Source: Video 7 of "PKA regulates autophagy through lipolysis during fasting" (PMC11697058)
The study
The authors withdraw food from Caenorhabditis elegans for short (4 h) or long (8 h) periods and study stored lipids, autophagy, kinase signalling and behaviour. Some worms receive berberine, an AMPK activator used to raise autophagy.

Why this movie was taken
It belongs to the pharyngeal pumping assay, in which contraction and relaxation cycles of the pharyngeal muscles were counted by eye in bright-field images. It is a single panel, without fluorescent markers, printed "Fasted". Printed labels point to the intestinal tract, grinder, pharynx and mouth tip; they stay at fixed positions while the worm moves, so they do not always match the structures. Fasting length, exact strain, any drug treatment, frame interval and scale are not given; the assays generally used young adults.

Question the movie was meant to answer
How does the pharynx of a fasted worm move, and how often does it pump?

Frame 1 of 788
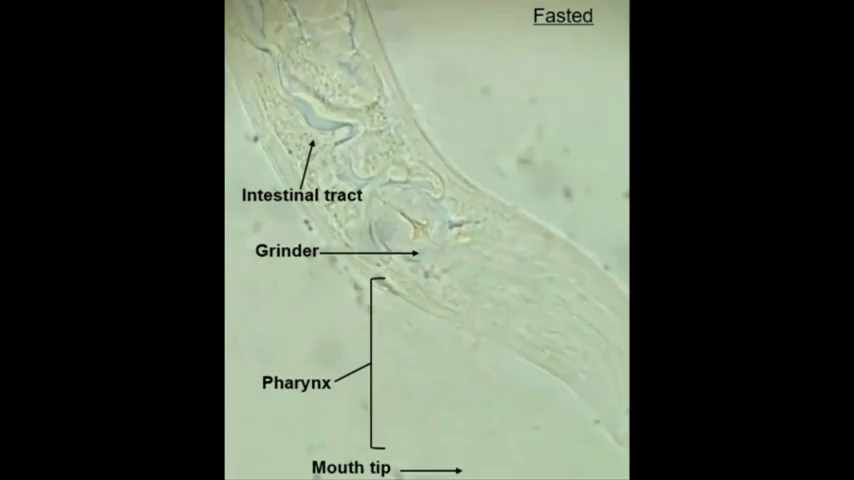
The feeding organ filmed here is the pharynx of *C. elegans*, a muscular tube that sucks in bacteria, crushes them and passes them to the gut. From other work, its radial muscle fibres pull the lumen open when they contract and let it close on relaxation, with cholinergic MC neurons setting the fast rhythm and serotonin speeding it when food is present. In the terminal bulb, contraction rotates the hard cuticular plates of the grinder, so each grinder stroke can be counted as a pump. The assay asks how a worm without food runs this pump, since hunger can alter both its rate and its regularity.

In this worm the rounded terminal bulb is in focus, with the grinder as a compact, star-like refractile body just behind the tip of its printed arrow. The anterior pharynx runs forward into the fainter part of the body, and the mouth is not in view. Behind the bulb, the intestinal cells surround a winding, clear lumen with no obvious packed bacteria, consistent with fasting but not proof of it. Their cytoplasm is still granular, probably from a mix of lipid droplets, yolk and lysosome-related gut granules, which bright-field cannot separate. A single frame cannot show whether the bulb is contracting or at rest.

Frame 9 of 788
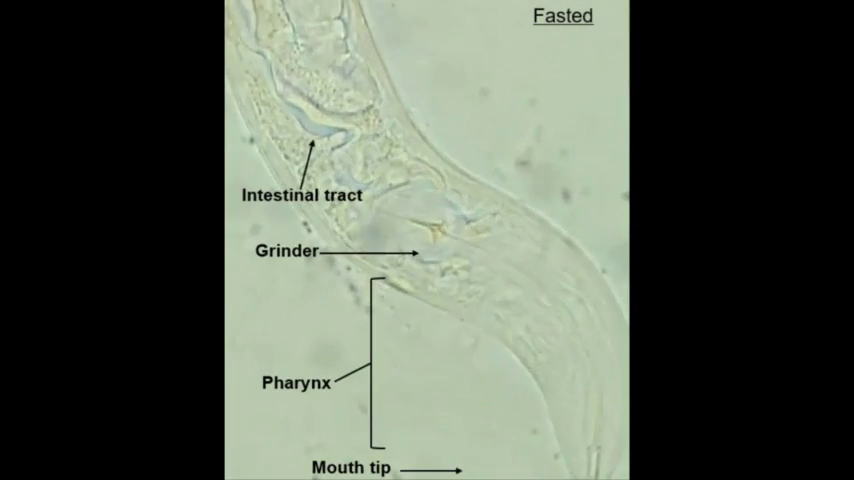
The worm is swinging and extending its head, and its pharynx is carried along; no clear pump shows yet. Body-wall muscles on one side of the neck probably shorten while the opposite side relaxes, curving the head until the mouth end comes into view and then pushes on past the edge. The parallel cuticle walls of the buccal cavity now mark where food would enter.

The terminal bulb slides toward the head while the front of the intestine hardly follows, so the junction between them is stretched and the bulb looks longer. The grinder moves with the bulb and its star draws out into a thinner shape, with a fine line, probably the pharyngeal lumen, leading forward from it. Because this change builds up along with the head movement, passive stretch or a slight roll of the worm explains it at least as well as bulb contraction. A countable pump would need the plates to turn and snap back within a bulb that is otherwise still.

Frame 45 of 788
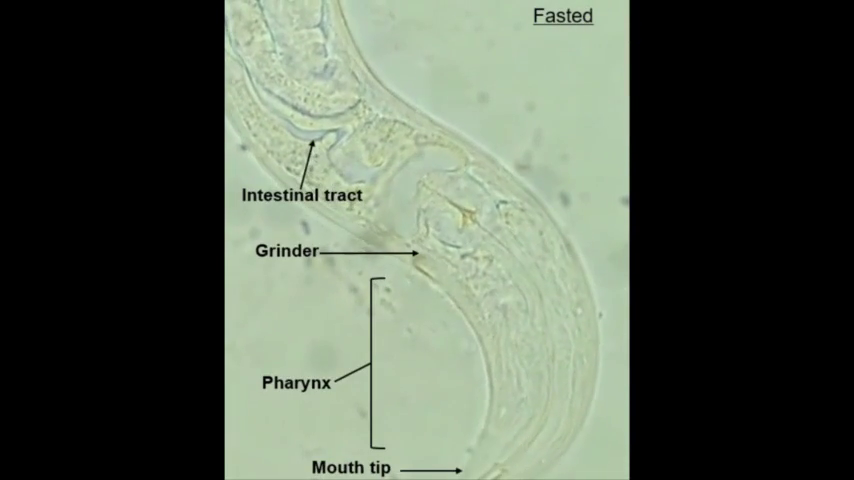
The worm deepens its neck bend, and the pharynx flexes with it: body-wall muscle on the inner side of the curve is probably shortening, sweeping the buccal cavity toward that side, while the long pharyngeal outlines follow the same arc.

The terminal bulb continues to advance relative to the intestine, and a clear crescent gradually widens between its rear edge and the granular intestinal cells. This is probably fluid, either in the pseudocoelom or in an expanded anterior intestinal lumen; bright-field cannot decide. The bulb's rear margin is now distinct, so the lengthening I described earlier was probably partly this gap opening rather than the bulb itself stretching.

The terminal bulb makes one stroke early in the interval (frames 15–17): the grinder plates turn from a drawn-out tripod into a compact, split star and are back by frame 19, while the bulb's outline hardly changes. That speed and that steady outline fit radial muscle contracting and relaxing better than a slow roll. The plates then stay in the drawn-out form, so this is probably their resting position, and no second stroke follows while the bulb is carried forward.

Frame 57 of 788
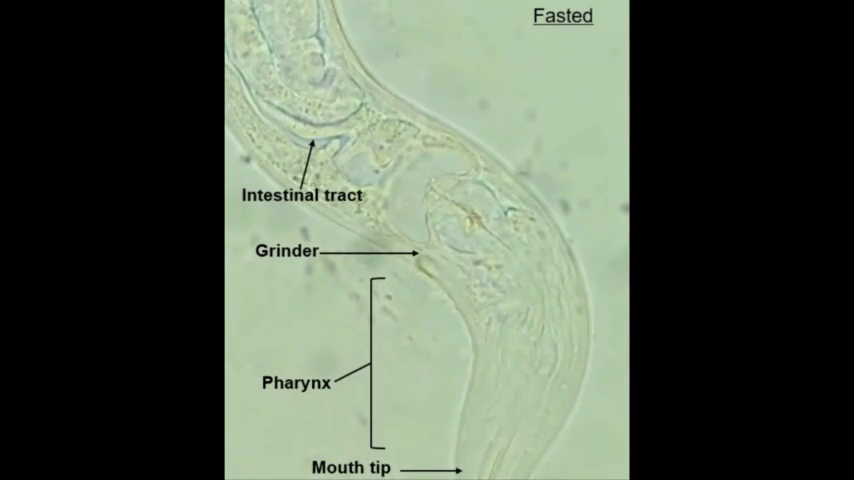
The worm unbends its neck and pushes its head forward, so the largest motion is body-wall muscle at work. The inner side of the bend, shortened before, is probably relaxing while the opposite side takes up tension: the curve opens slowly at first, then quickly late in the interval, carrying the buccal cavity out of view.

The terminal bulb is drawn a little further headward, and the intestine follows less, so the clear space behind the bulb widens again. A strip of granular cytoplasm separates this space from the clear intestinal lumen behind it, which slightly favours pseudocoelomic fluid over a swollen lumen, though overlap in depth could mislead.

The grinder holds its drawn-out resting shape through most of the interval, then turns compact and ragged in the last sampled frames (55–57). The bulb's outline stays put as the plates change, so a second stroke is probably under way, although the head swings at the same moment and some blur from that movement could add to the effect.

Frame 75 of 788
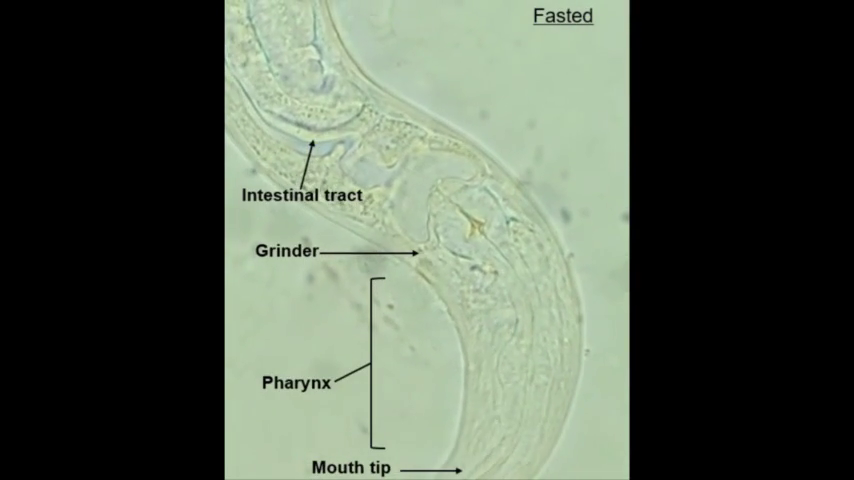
The worm is bending its neck again, probably through renewed shortening of body-wall muscle on the inner side of the curve. The head swings gradually back toward that side, the concave flank deepens, and the long pharyngeal outlines bend with it. The intestine and the clear space behind the bulb change little, so this is mainly local steering by the head and neck.

The grinder plates return at once: the ragged star becomes a crisp, forked tripod by frame 59, with the probable lumen running forward from it. This completes the stroke begun at the end of the previous interval, and its brevity fits a quick relaxation of the bulb muscle. The plates then hold their form while the neck keeps bending, so the terminal bulb is at rest for the remainder and pumping pauses. One stroke followed by a rest is too little to give a rate.

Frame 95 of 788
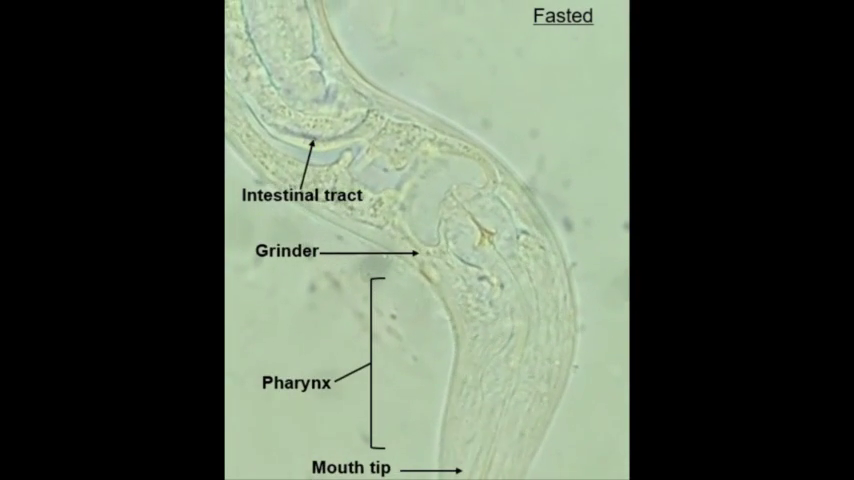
The worm moves its bend back along the body: the broad curve of the neck tightens near the terminal bulb, while the tissue ahead of it straightens as the head swings further toward the concave side. Most of this happens in a short burst midway through the interval. Body-wall muscle on the inner side is probably shortening further back as the muscle in front relaxes, the front-to-back order known from forward crawling.

The bulb also creeps headward, but now the front of the intestine moves along with it. The clear space between them therefore shifts more than it widens, suggesting that slack at this junction is largely used up.

The grinder keeps its forked resting outline and only looks slightly thicker at the end, a change small enough for a slight roll or focus shift. The plates do not visibly turn and return, so the pause in pumping continues; a stroke shorter than the sampling could still be missed.

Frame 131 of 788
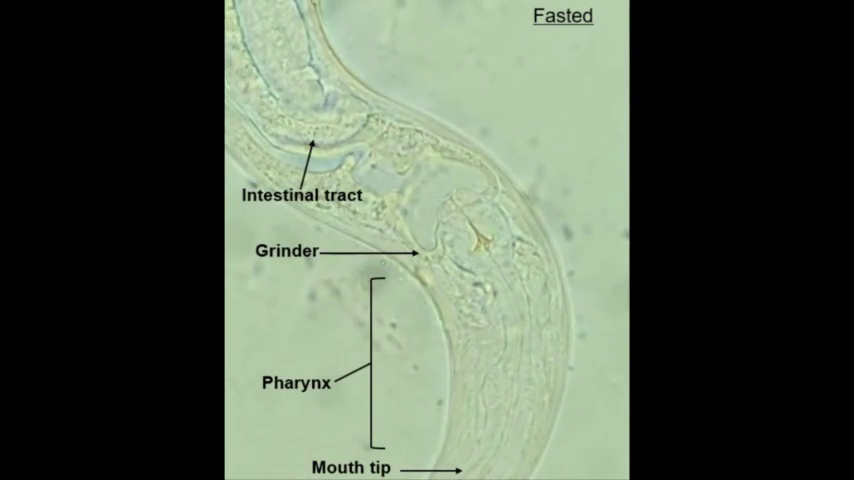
Fluid is moving in the clear pocket at the front of the intestine while the pharynx is nearly quiet. A single dark particle there drifts headward to the pocket's front edge by about frame 107, lingers to about 115, then travels back past its starting point, while the surrounding granular cytoplasm shifts much less. The pocket is therefore probably open fluid, most likely intestinal lumen, with contents displaced as body bending squeezes the gut. The particle turns back without entering the crescent behind the bulb, weakly supporting two separate spaces.

The grinder turns slightly more compact around frames 107–111, then regains its fork. This is a weaker change than the earlier strokes, so a partial stroke is possible but not certain. It falls while the particle rests at the front edge, so it did not drive the headward drift; it could have helped start the return.

The neck bend rounds into a smoother arc, mostly late in the interval, as the head again curls toward the concave side, probably through renewed shortening of body-wall muscle there. The bulb shifts slightly with it.

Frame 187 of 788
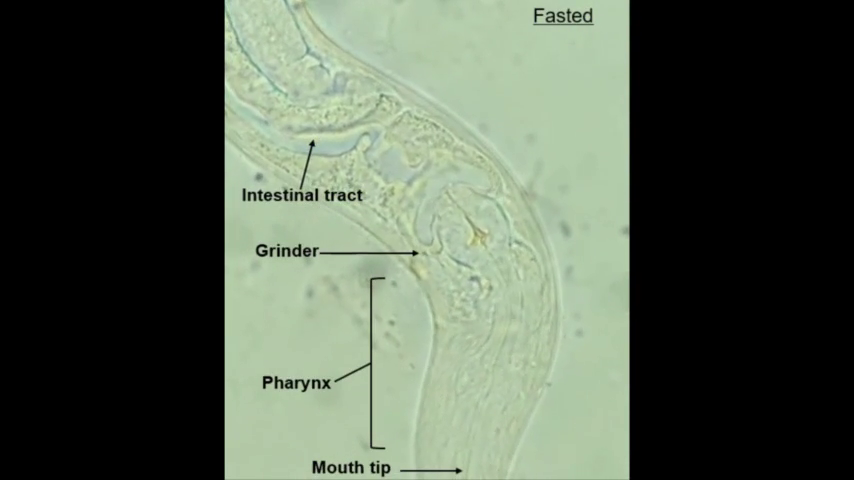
The trunk catches up with the head: the front of the intestine slides steadily headward while the terminal bulb stays nearly in place or shifts slightly back, so the junction that was stretched earlier now shortens. The clear crescent between them narrows, more clearly in the second half of the interval, while the pocket further back stays open. The crescent's fluid is therefore probably displaced around the bulb, which favours pseudocoelom and a space separate from the intestinal lumen, though a slight roll could exaggerate the narrowing.

The head swings further toward the concave side, mostly early on, and the bend then sits closer to the bulb as the tissue ahead straightens. Body-wall shortening passing backward, with the trunk drawn forward behind it, would explain both changes.

The grinder keeps its forked resting form with only slight variation and shows no turn and return within the bulb. The terminal bulb is therefore probably relaxed throughout, one of the longer pauses between strokes so far, though a stroke shorter than the sampling could be missed.

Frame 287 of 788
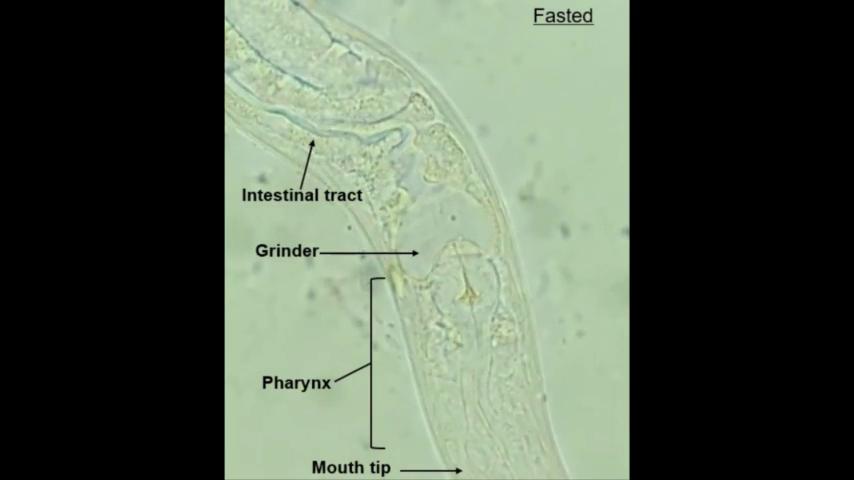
The worm's gut is redistributing fluid as the neck unbends, and the terminal bulb resumes occasional pumping. Body-wall muscle on the formerly concave side is probably relaxing; the bend opens fastest in the first two-thirds of the interval. The terminal bulb moves headward, outrunning the intestine, which also creeps forward.

The clear space behind the bulb swells into a broad chamber while the intestinal lumen further back narrows almost to a line. The granular strip that separated chamber and pocket opens, and thin, apparently intestinal tissue flanks the chamber. I therefore revise my pseudocoelom reading: this is more likely expanded anterior intestinal lumen, receiving fluid squeezed from behind, although a roll or focus shift could exaggerate the exchange.

The grinder turns slowly with the whole bulb, but three times its plates also flip briefly from tripod to compact star and back, at frames 191–193, 225 and 277, while the bulb's outline holds. Each flip is gone within one or two sampled frames, as expected of single contractions separated by long rests. A fine line runs back from the grinder to a rounded cap, probably the pharyngeal-intestinal valve. No food visibly crosses it.

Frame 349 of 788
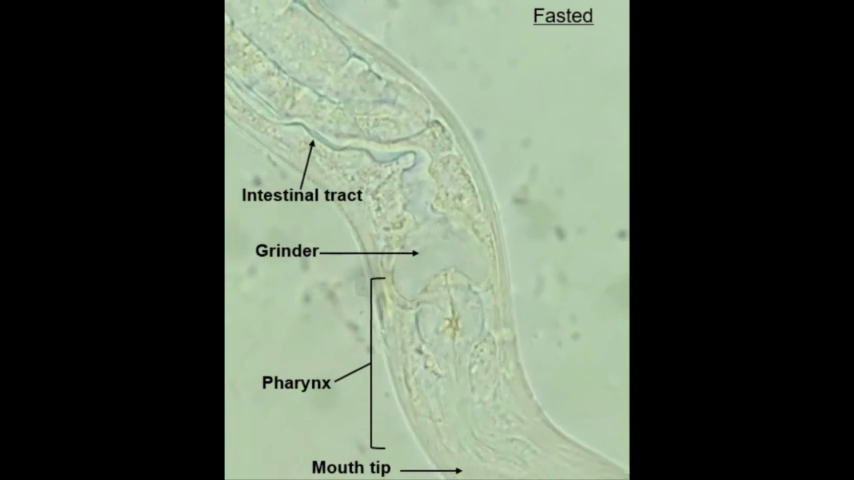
The terminal bulb pumps more often now: three strokes come about 20 frames apart, at frames 307–309, 329 and 347–349, the last still in progress as the interval ends. Each time the grinder turns from a drawn-out tripod into a compact, split star while the surrounding bulb and the valve cap behind it keep nearly the same outline. Plates turning and returning inside a steady bulb is what radial-muscle contraction and relaxation should produce, and a slow roll of the worm explains the repeats poorly. The tripod lasts far longer than the star, so the bulb spends most of the time relaxed. In other work, worms without food pump mainly as strokes separated by long pauses (PMC5296638); this spacing could fit that, but the unknown frame interval prevents a rate.

The worm meanwhile curls its head toward the side opposite the earlier bend, making the neck S-shaped, probably as body-wall muscle on that side shortens. Bulb and intestine advance almost together, so the chamber behind the bulb keeps roughly its length and stays open to the narrow lumen behind it. No clear passage of food accompanies the strokes, consistent with pumping without bacteria.

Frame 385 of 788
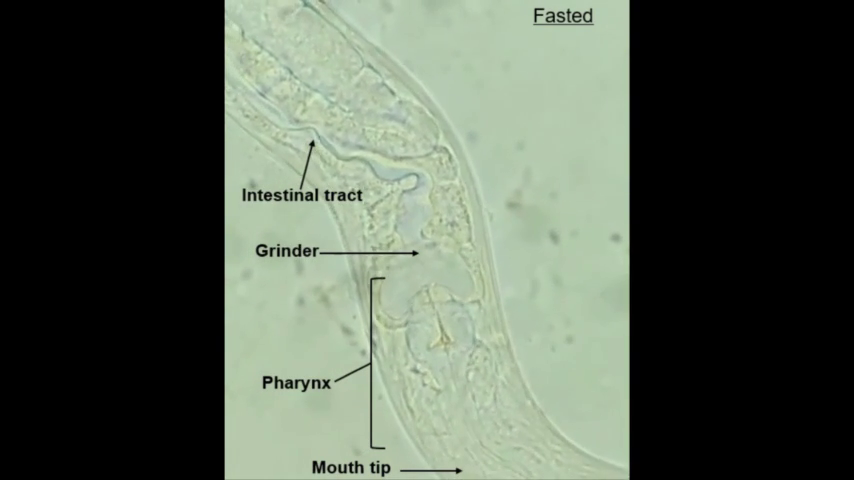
The terminal bulb keeps pumping at a similar spacing. Its grinder reopens from compact star to tripod at the very start (by frame 351), ending the previous stroke, then rests in that form through mid-interval. One further full stroke follows at frames 379–381: the plates turn compact and are back by 383, with bulb outline and valve cap nearly unchanged. This gap of about 32 frames is longer than the two before it, so the strokes are not evenly timed.

The worm also slides gradually headward, with the intestine advancing a little more than the bulb, probably as body-wall contraction passes along the trunk. The chamber shortens slightly and its edges wrap further around the valve, while the lumen behind it opens modestly. Some fluid is therefore probably pushed back into the gut, a partial reversal of the earlier transfer, although a slight roll could contribute. The valve projecting into this space further supports intestinal lumen. No food visibly crosses it.

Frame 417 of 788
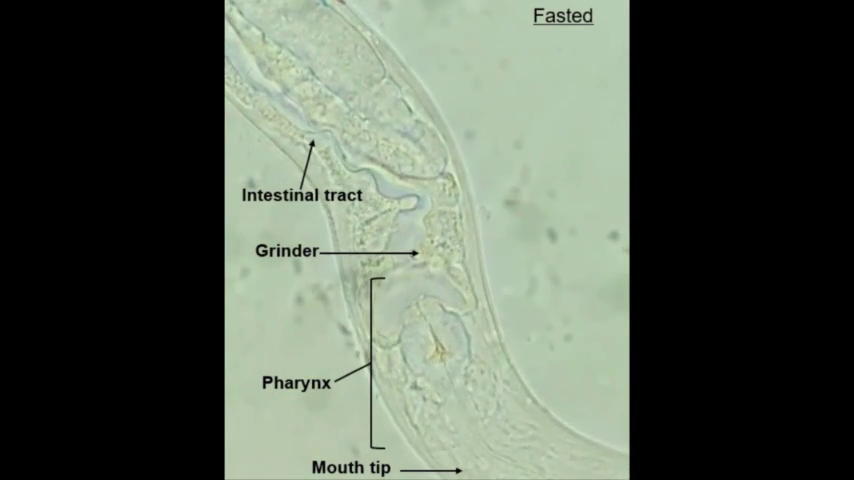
The trunk keeps pushing forward into the neck, telescoping the gut against the pharynx, probably as body-wall contraction passes along the worm. The intestine slides steadily headward, by clearly more than the terminal bulb, and the round-ended organ beside it, probably the anterior gonad arm, travels with it.

The chamber behind the bulb shortens into a crescent around the valve, while the lumen further back, beyond its winding stretch, opens wider. This strengthens the idea that body compression pushes fluid backward through one continuous intestinal lumen, though a slight roll could contribute. The winding wall folds keep their shape, as expected of a soft, largely empty gut being carried along.

The terminal bulb makes one stroke late in the interval: the grinder turns from tripod to compact star at frames 411–413 and is back by 415, within a bulb of nearly constant outline. It follows the previous stroke by about 32 frames, so single strokes continue. No food visibly crosses the valve, and the fluid shift builds up steadily across the interval, so locomotion explains it better than one stroke does.

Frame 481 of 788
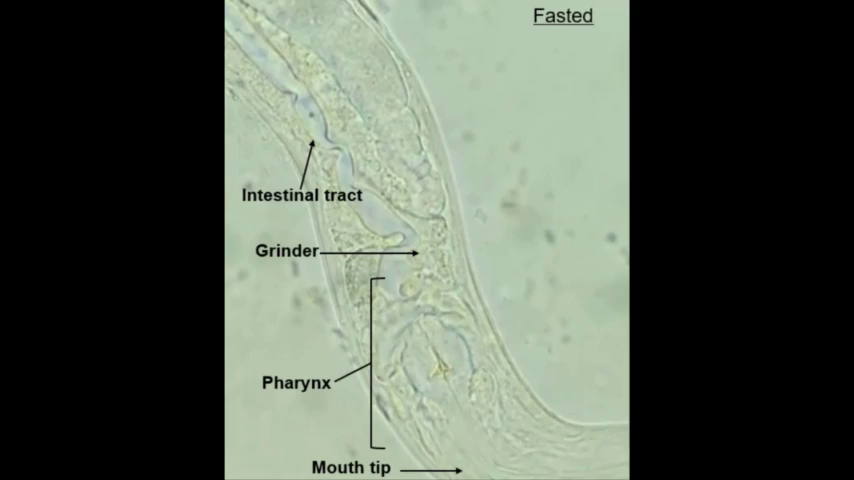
The forward-driven trunk has nearly emptied the chamber behind the pharynx, and its fluid has probably moved back along the gut. The intestine and probable gonad arm slide headward by more than twice as much as the terminal bulb, so the first intestinal cells close around the valve. The crescent there collapses fastest mid-interval, while the lumen just behind the inward wall fold fills into a broad pocket and the winding stretch further back opens too. This matched timing strengthens the case for one continuous lumen squeezed by body-wall contraction, though a roll or focus shift may exaggerate the collapse. A dark particle shows briefly in the winding stretch around frame 459, and one is distinct further back from about 475; if they are the same, it was carried rearward, but the path between is not visible.

The neck bend sharpens ahead of the bulb, as expected if body-wall muscle shortens on its inner side. The grinder rests as a tripod for most of the interval and makes one stroke near its end, at frames 475–477, after a pause of about 60 frames. No food visibly crosses the valve.

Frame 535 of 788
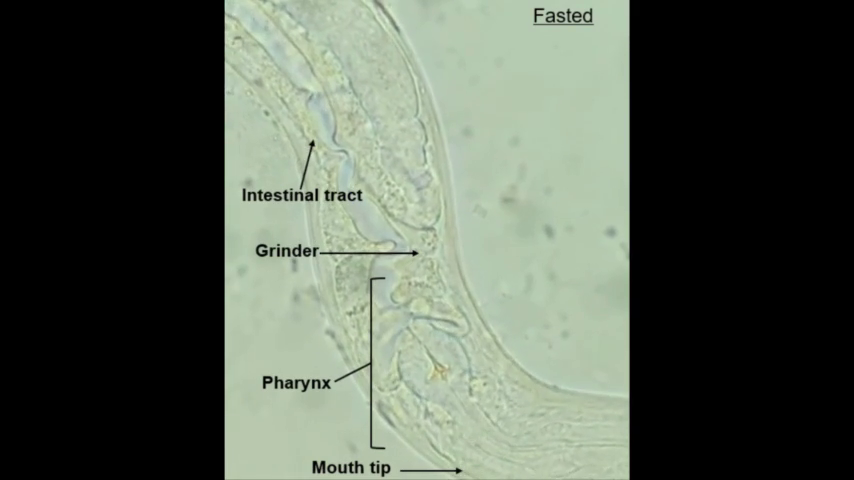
Fluid in the gut moves back and forth while the pharynx rests. The dark particle in the rear lumen drifts headward to about frame 493, slips back, drifts headward again to the entrance of the winding stretch by about 521, then returns rearward past its starting point by about 533. The grinder keeps its tripod form throughout, with no turn and return, so these reversals cannot be matched to pharyngeal strokes. Body movement squeezing the gut is the likelier driver, since in other work body bending spreads gut contents (PMC9492717); contraction linked to defecation also moves them to and fro, and the tail is out of view. This adds to-and-fro movement to my earlier picture of fluid pushed only backward, although one particle may not track the bulk flow.

The trunk keeps advancing, and the intestine and probable gonad arm slide modestly headward while the terminal bulb stays almost in place. Tissue at the junction buckles into a sharp, curved fold against the rear of the bulb, as expected if it is compressed lengthwise. The head also swings further toward the concave side, probably through body-wall shortening there.

The terminal bulb is therefore in one of its longer pauses, though a stroke shorter than the sampling could be missed.

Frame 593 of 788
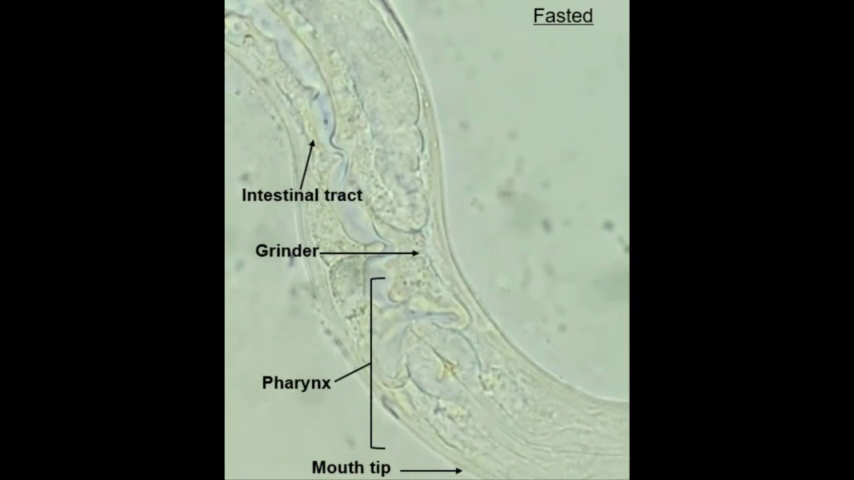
The terminal bulb pumps again after its pause, while the forward push of the trunk stops. The grinder turns from tripod to compact, split star and back at frames 551–553 and again, more widely, at 585–587, with the bulb's outline nearly unchanged each time. Between the strokes the plates rest; slow fading of the rear part of the bulb's lumen is better explained by a small roll or focus shift than by contraction.

The intestine and probable gonad arm now shift sideways more than headward. The neck bend tightens slightly to mid-interval and then eases back, so body-wall tension on its inner side probably rises and falls. The fold behind the bulb stays buckled, but its clear slit broadens over the second half, perhaps because less lengthwise compression lets some fluid back in.

The dark particle moves forward from the rear wall fold, holds nearly still from about 547 to 565, straight through the first stroke, then retreats to that fold by 577 without any stroke, and comes forward again. At the second stroke it slips back only slightly. Most of its movement is therefore not timed to pumping, which favours the moving body as the driver.

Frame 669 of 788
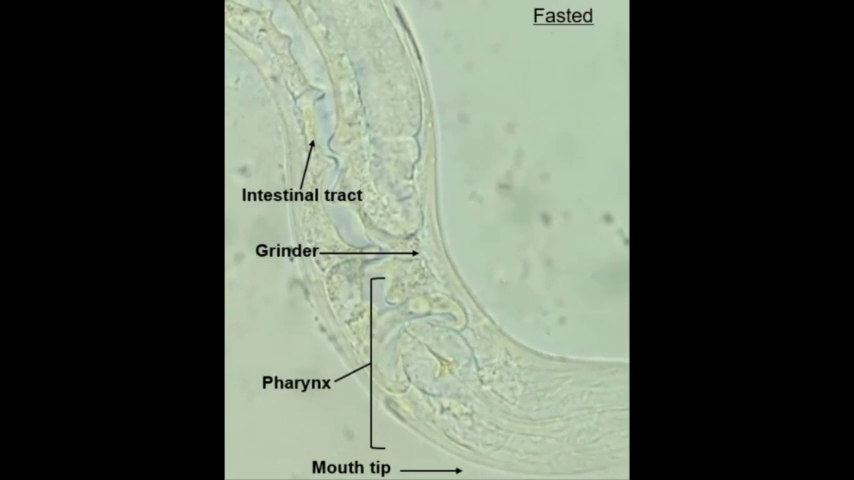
The worm is steering its head again while it pumps and fluid in its gut moves back and forth. Its head swings gradually further toward the concave side and the long pharyngeal outlines follow, probably as body-wall muscle there shortens. The terminal bulb moves slightly back and sideways while the intestine edges headward, so the fold at their junction curls more tightly behind the bulb. This fits renewed lengthwise compression.

The terminal bulb makes two strokes: the grinder plates flip to a compact, split star at frames 607–609 and again, more briefly, at 641, returning to the tripod each time inside a steady bulb. In the narrow lumen, the dark particle creeps headward until about 605, jumps back as the first stroke begins, and continues rearward to about 621; it is sharp again near 637, then blurs. The matched timing of the jump could mean that the contracting bulb pushed fluid into the gut, but one coincidence is thin evidence, because other reversals came without a stroke.

The line running rearward from the grinder sharpens again, supporting my view that its earlier fading was a focus or roll effect.

